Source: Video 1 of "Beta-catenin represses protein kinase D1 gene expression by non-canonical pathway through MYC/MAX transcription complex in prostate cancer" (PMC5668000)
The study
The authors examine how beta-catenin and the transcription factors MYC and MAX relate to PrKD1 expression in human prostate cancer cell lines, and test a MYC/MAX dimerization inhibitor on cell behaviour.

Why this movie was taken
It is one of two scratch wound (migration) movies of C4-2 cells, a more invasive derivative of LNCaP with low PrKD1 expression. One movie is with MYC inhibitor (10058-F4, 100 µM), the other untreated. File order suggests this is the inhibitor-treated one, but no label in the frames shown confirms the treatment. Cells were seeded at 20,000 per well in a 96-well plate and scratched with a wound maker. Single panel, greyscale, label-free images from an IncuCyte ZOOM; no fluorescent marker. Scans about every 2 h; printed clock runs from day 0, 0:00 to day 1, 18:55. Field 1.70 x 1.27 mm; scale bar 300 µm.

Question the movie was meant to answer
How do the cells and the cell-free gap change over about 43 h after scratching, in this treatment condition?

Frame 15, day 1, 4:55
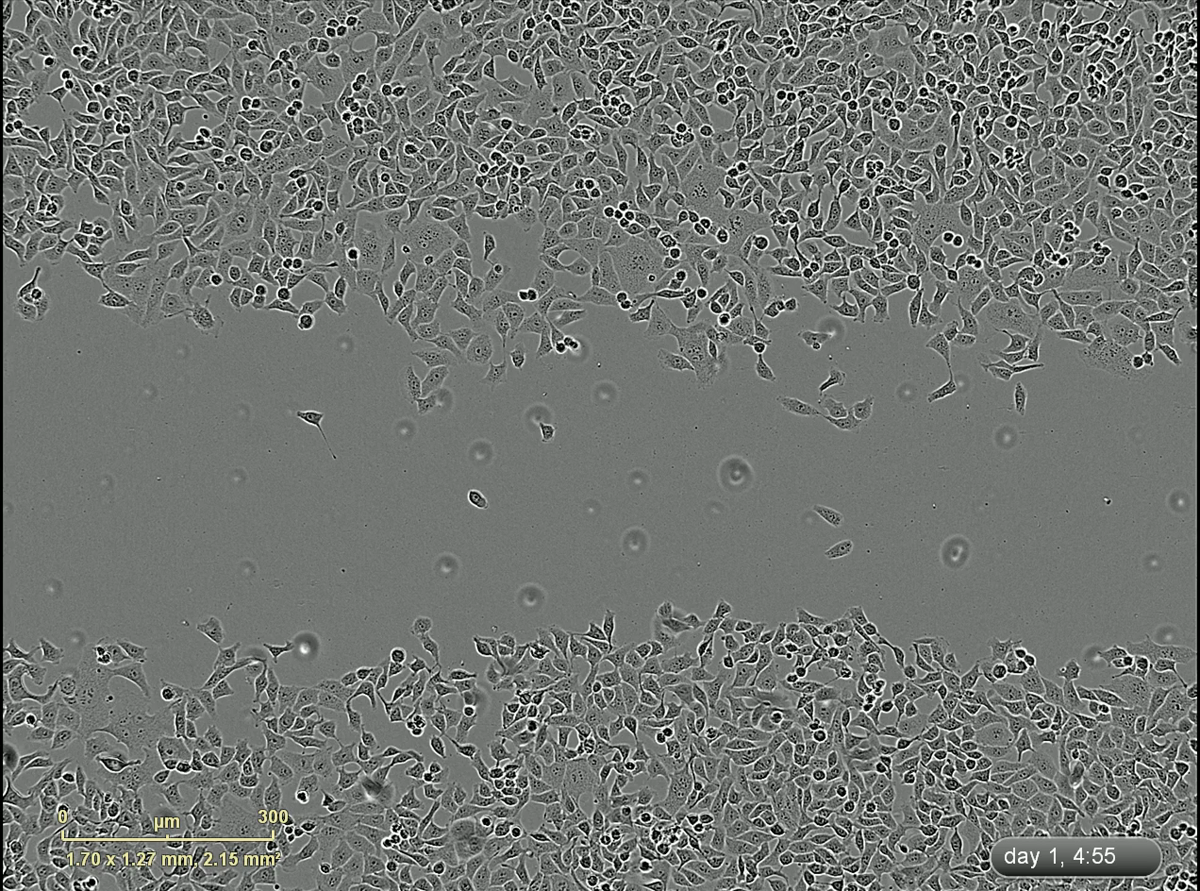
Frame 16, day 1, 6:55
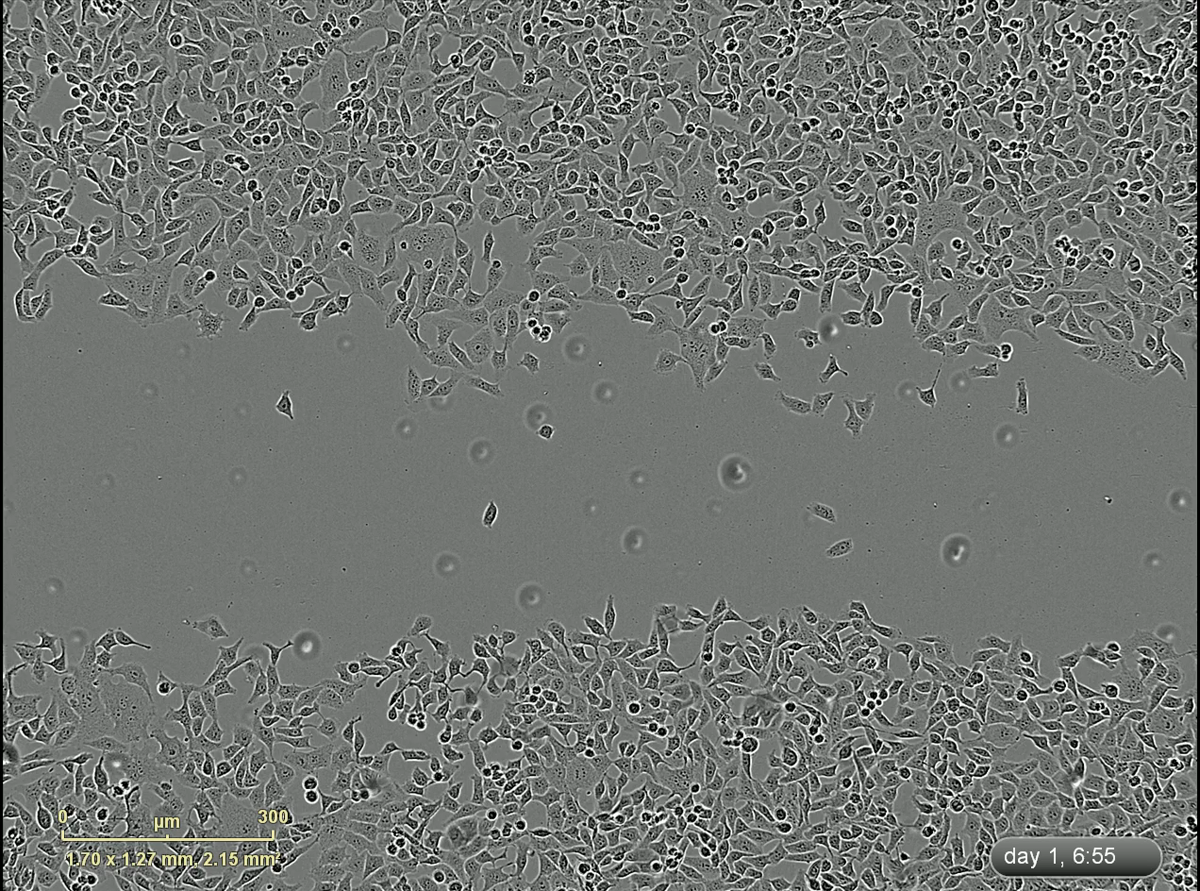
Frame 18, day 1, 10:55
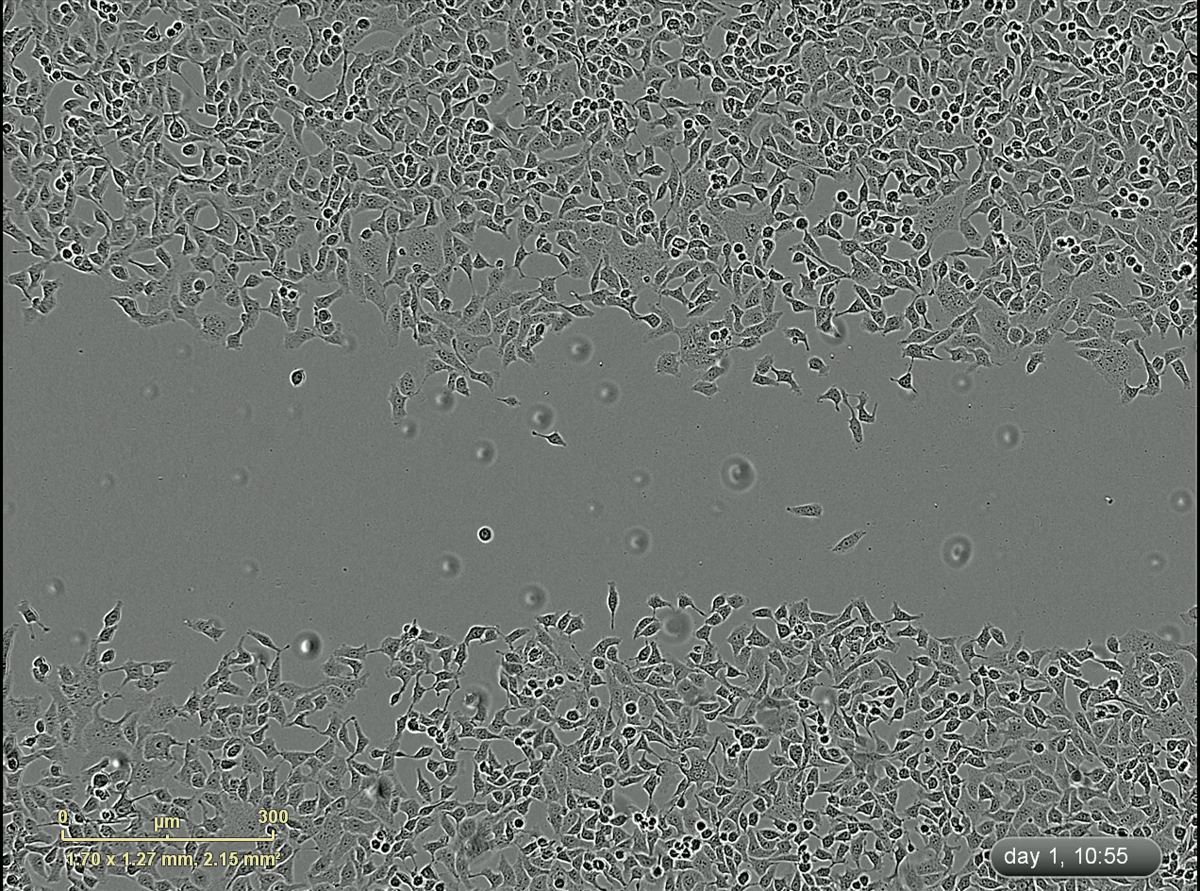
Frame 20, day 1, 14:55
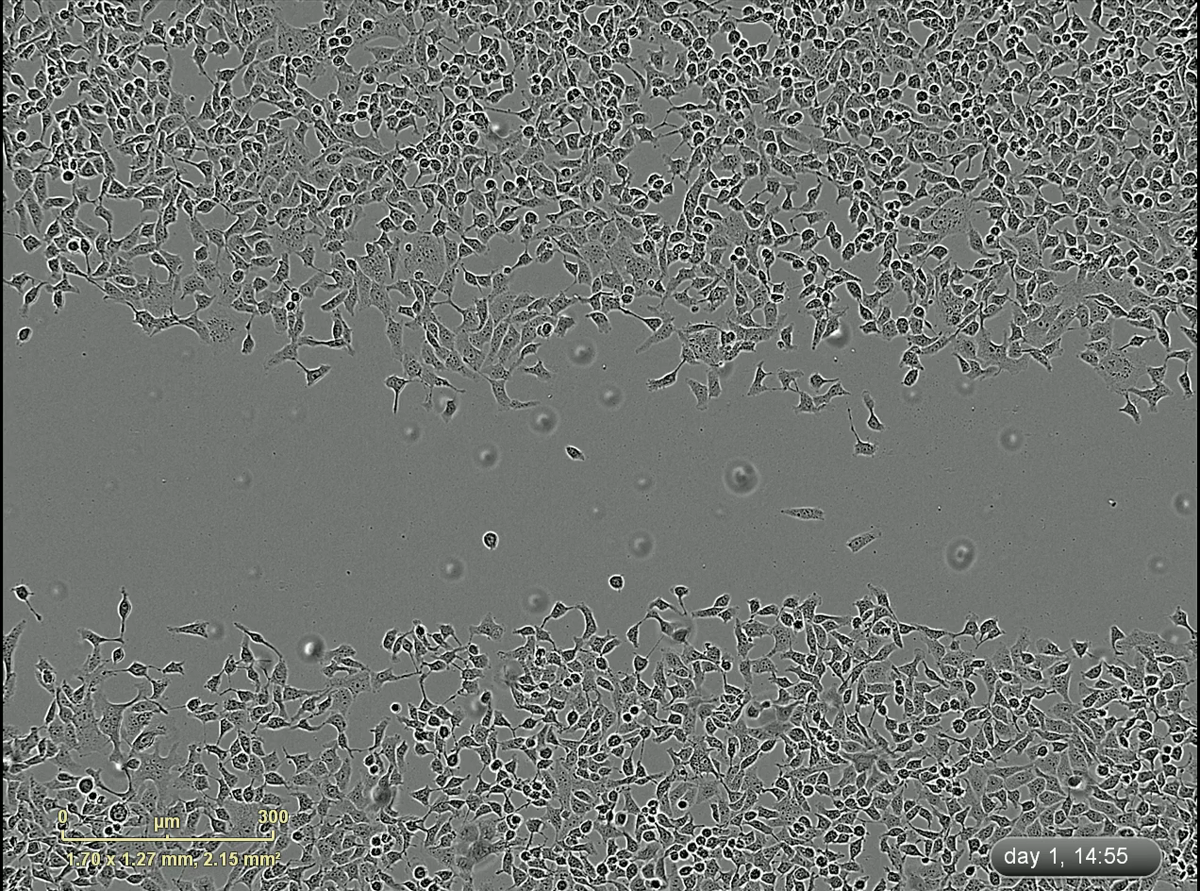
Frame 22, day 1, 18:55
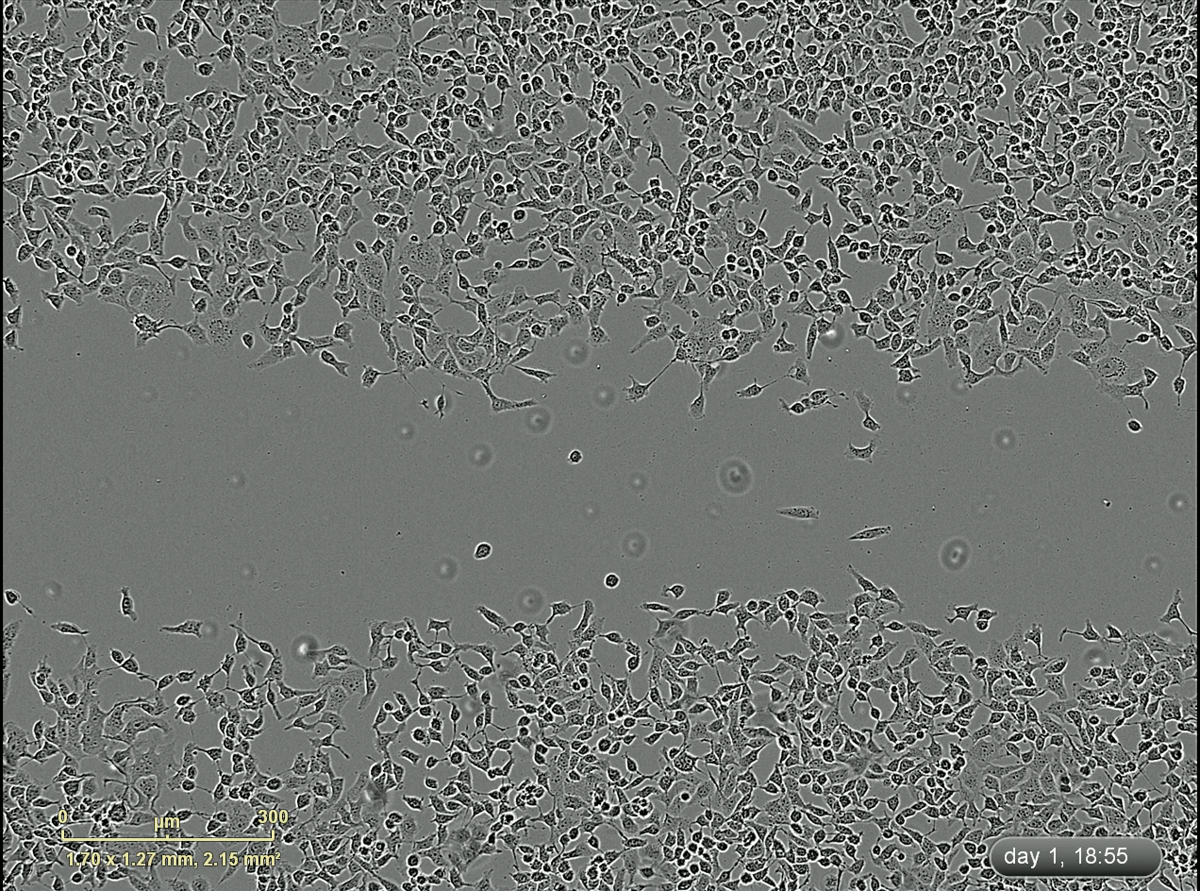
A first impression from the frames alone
Sheets perforate from within late in the movie, without the margins pulling back. Frames: from about 12:55 on day 1, cells that shared long borders shrink to compact, bright-rimmed bodies joined by thin processes, and bare pores open inside both sheets over the same few hours. Neither margin retreats as a whole, and the cells do not spread into the free gap. Known: a sheet under tension that loses anchorage usually recoils at its free edge. Inference: each cell shrinks in place on persisting adhesions, which points to a well-wide cue (delayed drug toxicity, loss of spreading or weaker junctions) rather than to wound geometry. By my earlier comparison, the denser untreated well stays packed at this clock time, which argues against medium depletion. The roughly 36 h delay suggests slow loss of a protein, or accumulated stress, rather than immediate drug chemistry.

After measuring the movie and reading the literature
Holes open inside the inhibitor-treated cell sheet
In the one prostate cancer well treated with a MYC inhibitor, bare holes open inside the cell sheets late in the movie (29 of 33 small areas at the end, 0 of 33 in the untreated well) as cells draw in and bunch together while the wound edges hold still, but whether the drug causes this, when it was added and whether some cells die are untested.

What is untested comes first: there is one inhibitor well and one untreated well, no vehicle, no death or junction marker, and no stated time of drug addition. Cause and mechanism are therefore inference.

What is seen is solid. Late in the inhibitor movie, C4-2 cells that lay edge to edge become compact bodies joined by thin processes, and bare floor opens between them. Of 33 fixed interior tiles, 12 are more than 2% bare at frame 12 and 29 at frame 22; in the untreated well 0 of 33 are so at either time. Holes lie beyond 250 um from the margin as well as near it, and tiles of equal cell number still differ, 6.2 against 2.3%. The wound neither recoils nor closes, at 413 um in frames 19 and 22.

Two parts of the first reading need narrowing. First, shrinkage in place is only part of it. Total bodies stay level while cover falls, but bodies fell in 13 of 19 opened tiles and rose on average elsewhere. Cells bunch, or some are lost where holes open and replaced elsewhere. Apoptosis is not excluded.

Second, the 36 h delay is uncertain. Holes build up gradually, with a bend at about 32-36 h that is clear above the wound and weak below it. Between 19:48 and 22:55 the field jumps by about half a frame in both movies, so the plate was probably handled. The wells diverge most after this break: closure 9.6, 5.7, 2.2 um/h against 12.0, 13.5, 7.8 untreated. Drug addition at the break fits the legend's overnight culture and the 10-15 h turn in Figure 3F. Against it, the inhibitor well was already about 20% slower beforehand, and my cover values neither start equal nor fall as the plot does (63.1 to 62.7%, against 51 to 44%). I hold the two timings about level.

Medium exhaustion is unlikely, since the denser untreated well stays closed. Lower density and earlier gaps may contribute. Brighter rims occur in both wells and prove nothing.

The paper plots a confluence dip but, in the passages and figure read, says nothing of holes. The nearest opened work already reports arrest and apoptosis with this compound. What is left is modest: in this well, confluence loss comes partly from inside the sheet, so it is not a pure measure of migration. Timed drug addition with vehicle, caspase dye and washout would decide.

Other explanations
1. Drug present from 0 h, slow action (about 45%). For: Methods order, washes then medium with or without inhibitor; about 20% slower before the break. Against: wells diverge most after the break; body count still rises 2.88 %/h before it.
2. Apoptosis or detachment as main opener (about 30%; overlaps with the lead). For: bodies fell in 13 of 19 opened tiles; granular bright cells; known with this compound (PMC4160551). Against: total bodies flat, Figure 3F later recovers. Attached dead cells count as bodies, and loss could be balanced by division. A caspase dye is the missing test.
3. Cells pulling into clumps after weaker junctions (about 30%; overlaps). For: bodies rise in unopened tiles as they fall in opened ones, processes between cells. Missing test: junction staining and tracking.
4. Lower starting density or pre-existing gaps (about 15% as main cause). For: sparser well, 12/33 tiles already over 2% bare at frame 12; untreated matched tiles also rise late to 2.32%. Against: matched tiles still differ. Matched untreated tiles lie nearer the margin, so the match is imperfect.
5. Vehicle effect or well-specific handling (about 15%). Cannot be excluded: one well each, no vehicle found in the text.
6. Medium depletion (about 5%). Against: denser untreated well on the same clock, 0/33 tiles open.
7. Focus or contrast artefact (under 3%). Against: untreated contrast also rises, without holes.

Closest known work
Nearest: PMC5668000, the source (opened): same assay, plots the confluence dip. Left as new: only the description that holes inside the sheet contribute, in this one well.
PMC4160551 (opened at passages): 10058-F4 gives G1 arrest, apoptosis and lower ATP within 24 h in ovarian cancer cells; same compound and similar delay, different cells, no live sheet imaging in the passages read.
PMC9830436 (opened at passages): 10058-F4 at 25 uM in PC3 prostate cells, cytotoxicity and reduced migration with a partner drug; lower dose, no holes described in the passages read.
PMC4032254 (opened at passages): 10058-F4 induces apoptosis, differentiation and neurites in MYCN neuroblastoma; processes look alike, but the time is about two weeks and the cells differ.
PMC4506581 (opened at passages): IncuCyte PC-3 scratch assays, separates motility from proliferation by counts behind the margin; method precedent, EGF rather than MYC inhibitor.
PMC3510439 and PMC5836074 (not opened; search openings only): cAMP-driven neuroendocrine shape in LNCaP, and MYC control of alpha6 integrin; leads only.

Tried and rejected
Pure shrinkage in place: dropped as the sole account after the tile test (bodies fell in 13 of 19 opened tiles). First texture mask missed small pores and was replaced. Dark-round-cell detector failed its positive control (near zero where round cells are obvious), so mitosis and death are not measured. Bright-pixel fraction rises in both wells and does not separate them. Whole-sheet pore area before frame 12 is confounded by the open lower-left bay and non-confluent sheet. Phase correlation missed the field jump; wide-shift density matching found it, with neighbouring pairs as positive controls. Ten searches gave no direct match for 10058-F4 with sheet holes or rounding; openly licensed titles and abstracts only.

